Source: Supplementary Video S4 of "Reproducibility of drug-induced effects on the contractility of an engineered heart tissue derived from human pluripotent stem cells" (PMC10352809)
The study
The authors make engineered heart tissues (EHTs) from human stem-cell-derived cardiomyocytes in a fibrin-based matrix, held between two deflectable microposts that act as force sensors. They use video to measure contractility at different culture ages, and test drug effects.

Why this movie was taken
It belongs to the baseline description of tissues kept in long culture. The EHT was made from iCell Cardiomyocytes2 (about 1.1 million cells per tissue), kept in EHT medium and filmed on day 90 after fabrication with the EHT measuring system. No drug is mentioned, and no electrical pacing is stated for this film. It is a single greyscale view with no fluorescent marker. Scale bar 1 mm. No clock is printed and the frame interval is not given.

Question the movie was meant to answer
What contractile activity, if any, does the tissue show at this age, and how is any movement distributed across the tissue and over time?

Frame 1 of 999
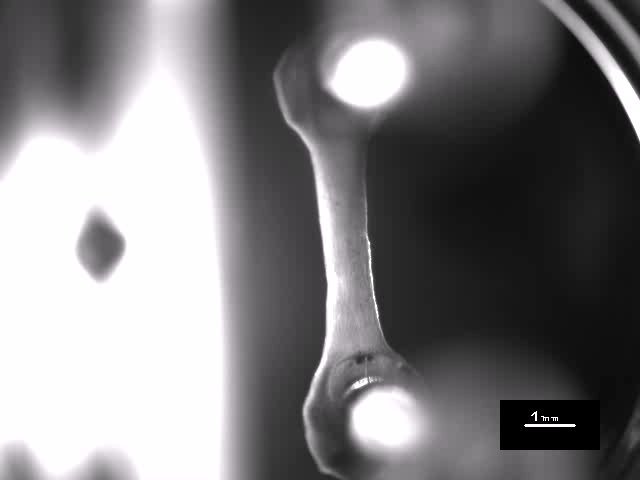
This engineered heart tissue is a strip of human stem-cell-derived cardiomyocytes that has remodelled its fibrin-based matrix into a compact band, about 1 mm wide at its waist, anchored around two flexible posts roughly 6 to 7 mm apart. The strip narrows between the posts and flares into a cuff around each, the shape expected when cells pull a gel tight against two fixed ends. Faint lengthwise striations near the lower post suggest that cells and matrix lie along the axis of tension, though single myocytes cannot be resolved.

In such tissues, pacemaker-like activity in some cells typically starts an action potential, gap junctions spread it, and calcium entry triggers release from the sarcoplasmic reticulum. Myosin then pulls on actin, the strip shortens and the posts bend inward; as calcium is pumped away, the elastic posts help stretch it back. Post deflection therefore reports force, and the film asks whether this long-cultured tissue still beats unpaced, how regularly, and whether the whole strip moves together.

For now the tissue is intact and attached at both ends, with a continuous body and smooth margins. One frame cannot distinguish rest from contraction, so it serves only as the reference length. Structural integrity does not by itself show that the myocytes are excitable.

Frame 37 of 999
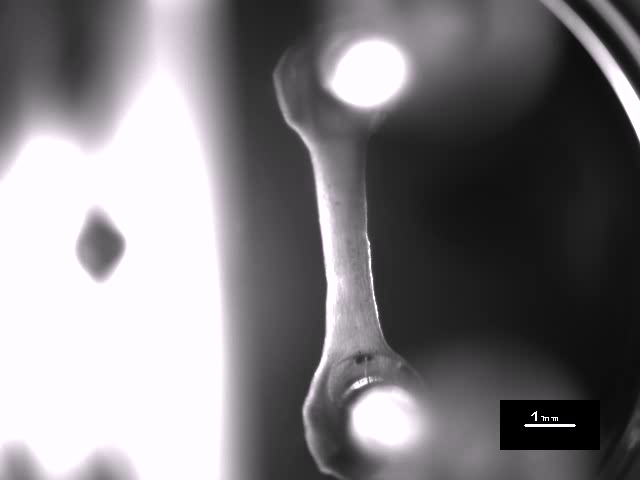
The tissue stays mechanically quiet over this stretch. The gap between the posts, the waist of the strip and the small dark marks in the cuff at the lower post all hold their positions, with no shortening or inward post bending that I can resolve. Sharper surface texture in places comes from video compression, not from cells changing shape.

The steady length probably reflects diastole: cytosolic calcium is low, few cross-bridges cycle, and passive tension in the cells and matrix balances the elastic posts. That makes the first frame a plausible resting reference, though a steady length alone cannot exclude sustained tone.

Because the frame interval is unknown, this could be an ordinary pause between spontaneous beats or the start of a longer silence. Slow pacemaking, failed excitation, or twitches too weak to bend the posts visibly would all look the same here, so loss of contractility cannot yet be inferred.

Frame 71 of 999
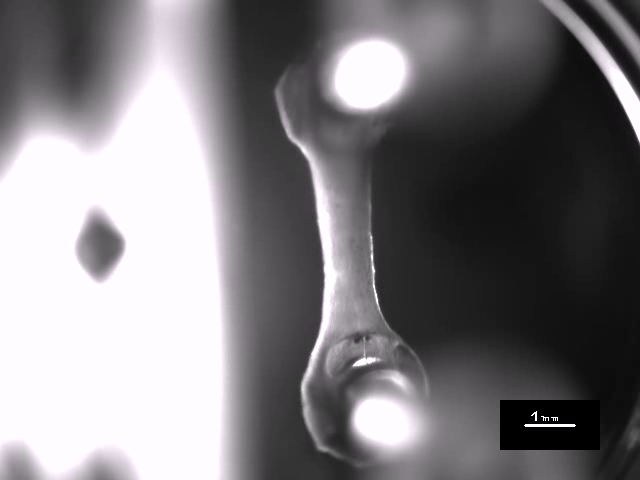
The tissue contracts for the first time. It leaves its resting length at about frame 53, shortens steadily for some 13 frames to a peak near frame 66, and has already begun to lengthen by frame 71. The dark marks at the lower post travel about 0.47 mm toward the waist and the upper cuff about 0.31 mm the other way, so the strip between the cuffs loses roughly 0.8 mm, or 17% of its length. It widens by about 10%, as expected if myocytes shorten at near-constant volume. The cells are therefore excitable and strong enough to work against the posts, and the earlier quiet stretch was a pause.

Both ends start to move within a frame of each other. That shows mechanical unity, but not how excitation spread: in other work both posts moved together even when the strip was paced from one end (PMC8828044). The rounded peak, with no plateau, probably follows a calcium rise that starts to fall before the tissue has held its force. Without pacing this would be a spontaneous beat, but one event gives no rhythm. The bright post spots barely move, so the cuffs track shortening better than the post gap I used earlier.

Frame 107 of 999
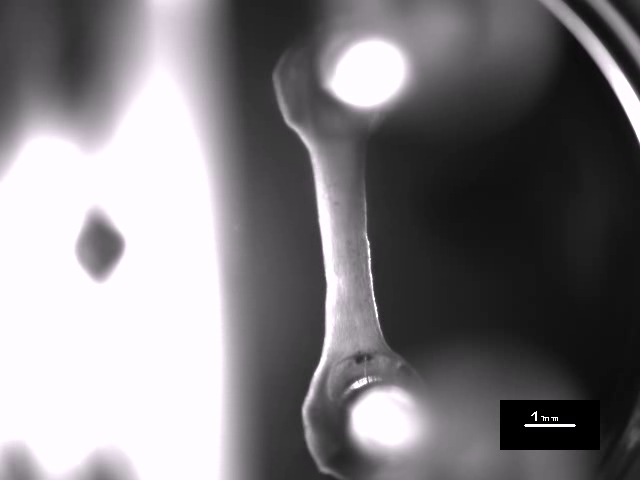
The tissue relaxes, completing its first full twitch of the film. It is half re-extended by frame 77, nearly nine tenths by frame 83 and within a few percent of rest by frame 89. Both cuffs move outward and the dark marks at the lower post return over the remaining 0.4 mm, while the waist narrows by roughly 0.1 mm, the reverse of the contraction. The recovered distance matches the earlier shortening, so no obvious residual contracture remains, although constant resting tone cannot be excluded.

Shortening took about 13 frames, whereas relaxation from the peak takes about 18 to 20 and slows towards its end. In cardiac muscle, this tail reflects calcium removal by SERCA and the sodium-calcium exchanger, then cross-bridge detachment. Here the bent posts probably provide the pull that re-extends the strip.

From about frame 91 to 107 the tissue is at rest, apart from a final creep of about a hundredth of a millimetre, probably in diastole, with no second beat yet. Both ends lengthen together to within about a frame, as expected for one mechanically continuous strip.

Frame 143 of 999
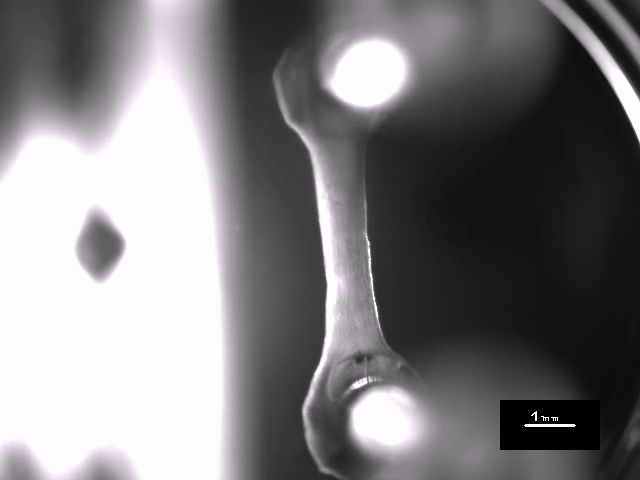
The tissue stays relaxed, and no second beat has begun. Both cuffs, the waist and the dark marks at the lower post keep their positions from frame 107 to 143, so the strip has now rested for about 54 frames since relaxation finished near frame 89. Above a tenth of its peak, the first twitch lasted roughly 31 frames. If the next beat comes, its onset will be at least about 90 frames after the first, and the tissue spends more of that cycle at rest than shortened.

During this pause, pacemaker-like cells are probably depolarizing slowly towards threshold while the other myocytes keep calcium low. The resting length is steady to within about 1% of the twitch, which argues against a developing contracture. I also see no aftercontraction at either cuff, though calcium release too weak to move the tissue would be invisible here. Regularity still cannot be judged from one beat.

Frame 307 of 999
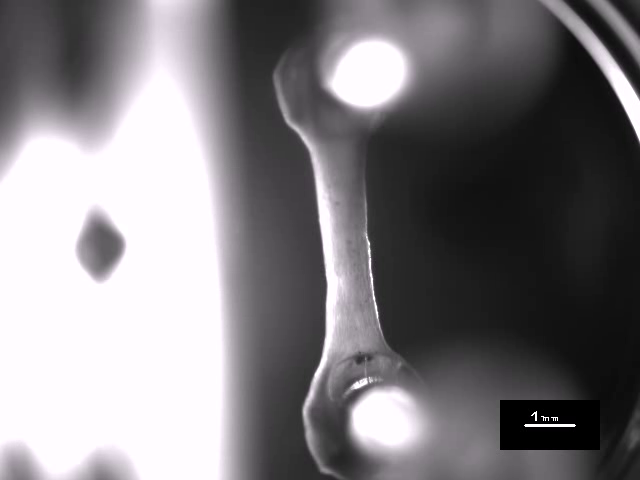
The tissue beats a second time, so its excitability was not limited to one isolated twitch. It begins to shorten near frame 196, peaks near frame 209 and has relaxed by about frame 230, then rests through frame 307. The dark marks at the lower post again travel about 0.47 mm and the upper cuff about 0.31 mm the other way, matching the first beat in size and in its 31-frame duration. Such similar shortening suggests that calcium release and force recruitment are preserved between these beats, and the strip still moves as one mechanical unit.

The two beats are 143 frames apart, and the tissue is shortened for only about a fifth of that time. The cuffs and waist return to their earlier resting positions, with no sign of developing contracture, loosening or detachment. Two beats give one interval, so regularity cannot yet be judged.

Long diastole could reflect maturation: in other stem-cell-derived myocyte cultures, more inward-rectifier current goes with less spontaneous firing (PMC7789971). Whether that happens here is a guess, since neither membrane voltage nor calcium is measured.

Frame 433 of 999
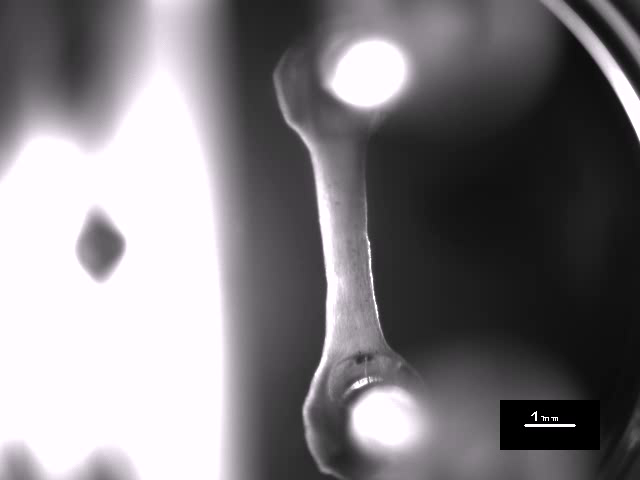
The tissue beats a third time, and its rhythm now looks regular. It starts to shorten near frame 339, peaks near frame 352, is nine tenths re-extended by frame 370 and is at rest from before frame 391 to 433. Both cuffs move inward together, and the dark marks at the lower post travel 0.47 mm, as in the first two beats. Equal shortening suggests that calcium release and force recruitment are preserved from beat to beat. The last 0.05 to 0.06 mm of shortening near frame 370 fits the slow tail of relaxation, and the return to the original length argues against accumulating contracture.

The interval from the second beat is again about 143 frames, within a frame of the first interval. Nothing moves the cuffs between these beats, so the tissue has one slow rhythm with no extra or dropped contractions so far. One dominant pacemaker-like region could set it, but so could an outside stimulus, and motion alone cannot tell them apart. A rhythm of this kind predicts another peak near frame 495.

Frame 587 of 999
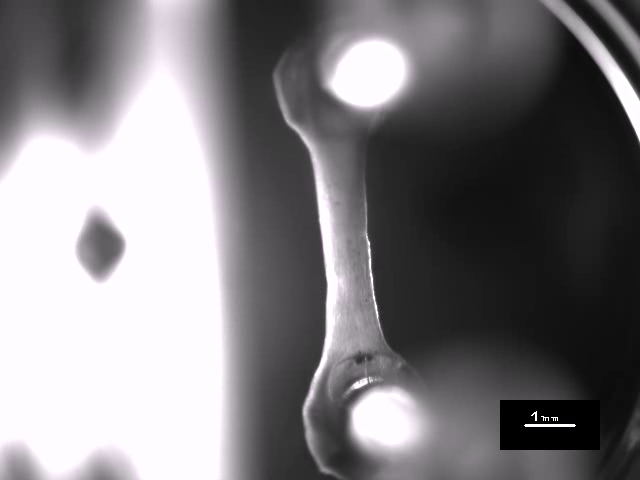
The tissue beats a fourth time, when its rhythm predicted, and at full size. It is relaxed until about frame 482, peaks near frame 495 and is nine tenths re-extended by frame 513. The dark marks at the lower post travel 0.47 mm and the upper cuff about 0.31 mm, so this beat is no weaker than the others. It then rests through frame 587.

The three intervals so far are all about 143 frames and differ by less than one frame. Spontaneously beating clusters of stem-cell-derived myocytes in other work varied by about 3% from beat to beat (PMC6773847), which would be about four frames here. The present steadiness therefore needs either a very stable dominant pacemaker region entraining the coupled strip, or electrical pacing that was not reported. Membrane voltage is not measured, so both remain open.

The unchanged resting length again argues against accumulating contracture, and equal beats argue against mechanical alternans, in which strong and weak beats would alternate.

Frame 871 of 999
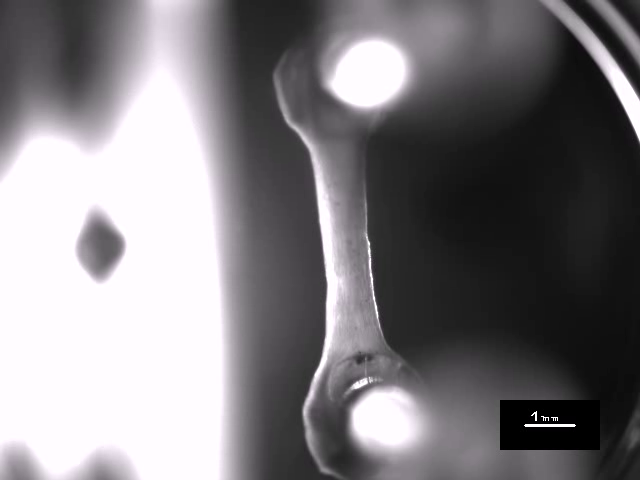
The tissue fires two more full-size twitches and recovers completely after each, keeping its slow, regular rhythm. The fifth beat starts near frame 626, peaks near 638 and is nine tenths relaxed by 656; the sixth starts near 769, peaks near 781 and is nine tenths relaxed by 800. In both, the cuffs move inward together and the dark marks at the lower post travel about 0.47 mm, the same as in every earlier beat.

The two new intervals are again about 143 frames, and the long rests between beats, including the one from just after 800 through 871, contain no smaller contraction. The tissue is therefore not beating twice as fast, skipping beats or adding ectopic ones. A single source, either one dominant pacemaker-like region or an outside stimulus, is the likely driver.

The relaxed shape matches frame 587, with no visible contracture or slippage. Beat size has not fallen over six beats, so calcium clearance and reloading of the sarcoplasmic reticulum probably finish within each long diastole.

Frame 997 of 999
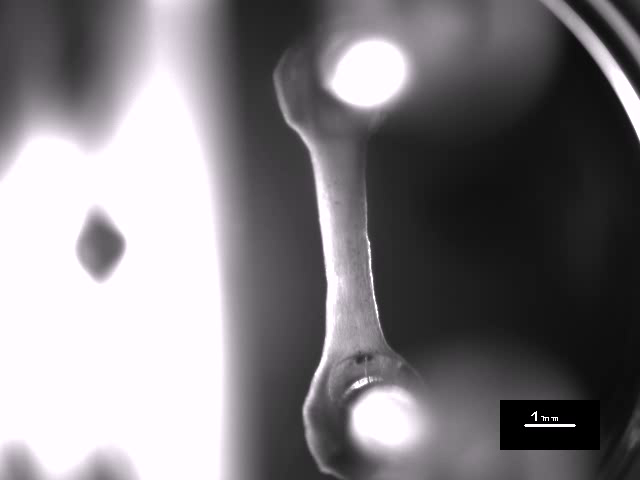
The tissue beats a seventh time, on schedule. It begins to shorten near frame 912, peaks near frame 925, is nine tenths relaxed by 943 and rests through 997. At frame 913 activation has only just begun, with the dark marks at the lower post about 0.1 mm inward; at 934 relaxation is under way with about 0.3 mm still to recover. Between them the marks reach the usual 0.47 mm, the upper cuff comes in by 0.31 mm and the strip widens.

All six intervals are close to 143 frames and differ by about half a frame at most. The coupled strip is therefore driven with almost clock-like regularity, by a very stable pacemaker region or by a stimulator. Rest through 997 is expected, since the next peak would fall near frame 1068, after the film ends.

The resting shape matches the start, so excitation, mechanical coupling and recovery are sustained, without visible contracture or slippage. The rate in beats per minute remains unknown.

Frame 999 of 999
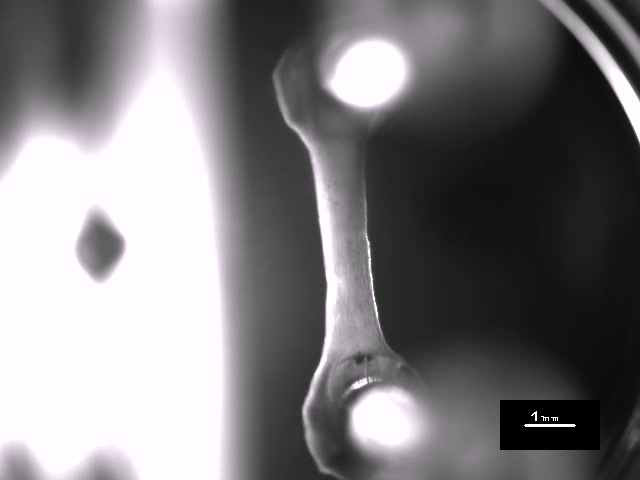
The tissue stays at rest through the last two frames. The cuffs, waist and dark marks at the lower post hold their positions, so the myocytes are probably still in diastole, with low calcium and passive tension balanced by the elastic posts. Two frames add almost nothing about rhythm, but the silence is consistent with the next onset being due near frame 1055, after the film ends.

Over the whole film, the strip shortens along its length in seven brief, equal twitches about 143 frames apart. Each draws both cuffs inward and ends at the same resting length. The coordinated movement shows that the tissue works as one mechanical unit and suggests that it is electrically coupled, while the site of pacemaking, the calcium handling and the absolute rate remain unmeasured here.

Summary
This heart tissue is a compact strip of human stem-cell-derived cardiomyocytes in fibrin, anchored at two posts. Typically, an action potential spreads through gap junctions, calcium rises and myosin shortens the strip; the elastic posts help stretch it back as calcium is cleared. The tissue makes seven full twitches, peaking near frames 66, 209, 352, 495, 638, 781 and 925. Each lasts about 31 frames, rising over about 13 and relaxing over 18 to 20, with no plateau. The strip between the cuffs shortens by about 0.8 mm, or 17%, and widens by about 10%, as near-constant volume predicts. It rests for over three quarters of each cycle and returns to the same length through frame 999.

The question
The movie answers most of it clearly. The tissue contracts rhythmically and as one unit: the lower cuff moves about 0.47 mm and the upper about 0.31 mm, both starting within a frame. Displacement grades along the strip through a nearly still region somewhat nearer the upper post, so shortening is not confined to one end. This fits the authors' label of synchronous beating, whereas their day 1 film shows no comparable twitches of the whole strip. Three limits remain. Joint cuff motion does not prove simultaneous excitation, because both posts also move together when a strip is paced from one end (PMC8828044). Beats per minute need the frame interval; if it were 100 frames per second, as in that study, the rate would be about 42 per minute, within the 40 to 70 reported for similar tissues (PMC3197640). The images do not confirm day 90.

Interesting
First, the beat intervals are 143.1 frames with a spread of only 0.2, or about 0.15%. The authors' day 14 film varies by about 3%, and 3% is also typical of spontaneous stem-cell-derived clusters (PMC6773847). One very stable pacemaker region could explain this, but unreported pacing is a serious alternative. I am sure of the regularity, unsure of its cause. Stimulator records, longer films and an HCN blocker such as ivabradine would help separate these.

Second, relaxation is slower than shortening, yet beat height varies by about 1% or less and the baseline does not drift. This suggests calcium clearance finishes within each long diastole, without mechanical alternans. The sodium-calcium exchanger may contribute, since its current is larger in engineered tissue than in human ventricle (PMC9368200). I am confident in the motion, not the mechanism. Calcium imaging during faster pacing, with SERCA or exchanger inhibition, would test it.

Third, the lower cuff moves about 1.5 times as far as the upper, although tension should be nearly equal at the two ends. The day 14 film shows a similar ratio, so unequal post compliance or viewing geometry is likelier than a weak half of the tissue. The bright spots barely move, but a crescent reflection beside the lower post travels nearly as far as the cuff, which favours post bending over sliding. My confidence is moderate. Calibrating each post and filming from the side would settle it.

